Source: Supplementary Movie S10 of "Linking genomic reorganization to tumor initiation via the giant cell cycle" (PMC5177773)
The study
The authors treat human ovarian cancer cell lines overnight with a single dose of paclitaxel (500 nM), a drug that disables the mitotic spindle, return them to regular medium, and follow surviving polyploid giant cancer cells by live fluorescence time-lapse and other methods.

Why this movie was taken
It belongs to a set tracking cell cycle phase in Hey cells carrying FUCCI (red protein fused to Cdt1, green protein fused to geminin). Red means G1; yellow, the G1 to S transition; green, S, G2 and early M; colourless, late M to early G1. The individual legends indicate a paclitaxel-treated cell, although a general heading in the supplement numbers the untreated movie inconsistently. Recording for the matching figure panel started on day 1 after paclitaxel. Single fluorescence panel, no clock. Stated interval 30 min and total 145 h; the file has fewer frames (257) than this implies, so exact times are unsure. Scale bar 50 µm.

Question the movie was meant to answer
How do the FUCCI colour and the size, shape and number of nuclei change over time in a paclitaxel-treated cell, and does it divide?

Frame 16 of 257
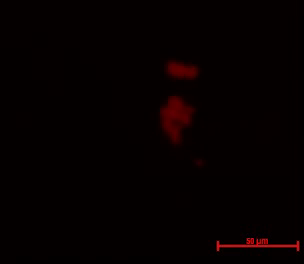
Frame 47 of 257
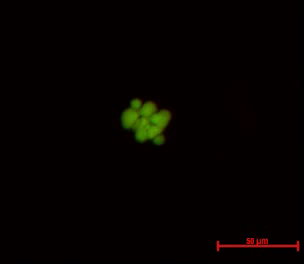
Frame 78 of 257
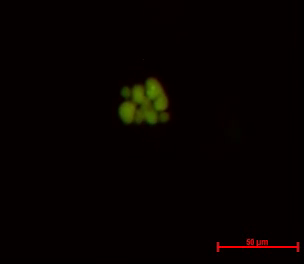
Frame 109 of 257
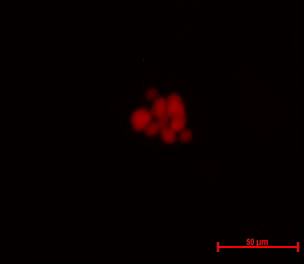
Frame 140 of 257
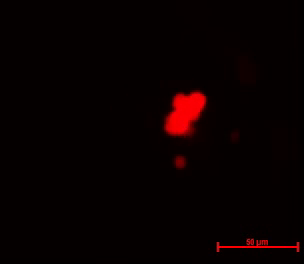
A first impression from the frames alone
Geminin drains slowly from intact, stable nuclei and the cell returns to a G1-like state without a visible mitosis. Seen: geminin falls from plateau to undetectable over about 12 h, while the same roughly eight rounded nuclei keep nearly the same arrangement and Cdt1 reporter persists. At the start of the movie (per the notes) geminin vanished within about an hour from one smooth sphere. Known: APC/C-Cdh1 can be activated early in G2 after damage, giving mitotic bypass. Inference: the same lineage uses two modes of geminin loss, one through a faulty mitosis and one bypassing it. This would be an endocycle-like step in a cell that is already multinucleated.

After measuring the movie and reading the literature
Giant cancer cell leaves G2 without dividing
In one paclitaxel-surviving cell with about eight nuclei, the S/G2 marker faded over about four to six hours with no visible break-up of the nuclei and the cell returned to a G1-like state; the paper's own figure already shows this, and the slow-versus-fast contrast is known from other cells.

What cannot be tested comes first: the movie has no DNA, envelope, chromosome or APC/C label. Absence of mitosis is inferred from nuclear shape in one cell, and the cause of geminin loss is untested.

The observation is real. In one multinucleated Hey cell the geminin reporter peaks at frame 63 and crosses 90%, 50% and 10% of peak at frames 72, 82 and 88. The nuclei stay separate while red rises and stays nuclear. Aligned correlation with frame 66 is 0.92-0.99. The same measure drops to 0.82 in one frame when a multinucleated S11 cell becomes a smooth round body, and is 0.78-0.79 after this cell's own first exit. That first exit lost green in about two frames and split the sphere into separate red masses.

The timing needs correcting. Frames matched by eye to Figure 3D give 15 min per frame in 7 of 8 intervals, with an 8.75 h gap between frames 46 and 47. The slow loss takes about 4.1 h, or 6 h over the quoted frames, not 12 h.

Four cells, in S10, S9 and S12 (two), lost green slowly with persistent nuclei, over about 2-4 h. Only S9 has transmitted light showing that the cell did not round. Five exits with rounding, spreading or break-up, in S10, S8, S11 and S13 (two), ended abruptly, although S8 and S11 declined modestly for several frames first. Both modes in one lineage were seen once.

Evidence against a technical loss is fair: a neighbour's faint green rises to frame 91. Limits are clipped green, falling sharpness and one poor S12 correlation of 0.66 at frame 136, probably a mask split.

The best reading, about 85% for this cell, is exit from S/G2 to a G1-like state without visible mitosis. Repeated endocycling is not shown in S10: green is absent for about 41 h afterwards. An S12 cell did regain geminin.

The source reports it. Figure 3D labels this sequence and Figure 3A draws a path that skips mitosis; the text says endomitosis was followed by endocycle. Figure S1 shows S-phase Hey cells falling to 8.7% by day 3, so the long pause is unsurprising. The nearest outside paper, PMC12316910, reports geminin loss within 30 min in mitosis but over 4 h in G2-to-G1 collapse, with Cdh1 and p21 tested. What is left is fall times from one lineage and a clock correction.

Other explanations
1. Short mitosis between frames, about 4%. FOR: 15-min sampling, no DNA label. AGAINST: loss spread over about 25 frames; shape measures differ from both disruption controls.
2. Bleaching, focus or display change, about 4%. FOR: clipped green, falling sharpness, an 8.75 h splice at 46/47. AGAINST: a neighbour's faint green rises (max 1 to 14) over frames 68-91; no splice in the window. That neighbour fades by frame 102, so it is a control only to frame 91.
3. Reporter silencing, reduced synthesis or a failing cell, about 7%. FOR: green never returns in S10; red later saturates (75% of interior pixels by frame 210). AGAINST: red reporter rises; S12 left and S9 regain geminin.

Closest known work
Nearest: PMC12316910 (opened, EMBO J 2025). FUCCI RPE1 cells with G2 damage pass from G2 to tetraploid G1 without mitosis; geminin is destroyed within 30 min in normal mitosis but over 4 h after damage or Nutlin-3A; p53/p21 needed, reduced by Cdh1 loss; arrested up to 48 h. Same kinetics contrast. Differs: drug, ordinary mononucleate RPE1 line, mechanism tested.
PMC5177773 (source, opened): the same cell and the same reading; no fall time given.
PMC3277280 (opened, 2011): Fucci2 NMuMG under etoposide go green to red without envelope breakdown or condensation, most only one round in 96 h; mis-segregation is the other outcome.
PMC12871375 (opened, preprint): high p21 gives G2 exit and endocycling, low p21 slippage and endomitosis.
PMC5711930 (opened, 2017): HeLa-Fucci after paclitaxel plus Aurora B inhibitor slip, replicate and slip again; the second exit is mitotic.
PMC7619399 (abstract only): cyclin E stress, p53/p21, mitotic bypass.
Left as new: fall times of both exits in one lineage (n = 1) and the movie's corrected clock.

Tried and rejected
The 46/47 green jump (57k to 158k) was first taken for a gain change; Fig. 3D timing shows an 8.75 h gap. Nucleus counting (5-8) was dropped. My first correlation control was unaligned and scored 0.81; repeated with alignment, the two controls gave 0.78-0.88 against 0.92-0.99, a modest separation, so the images matter too. No decay law was fitted because green is clipped. Searches 33-35 added only PMC3277280.

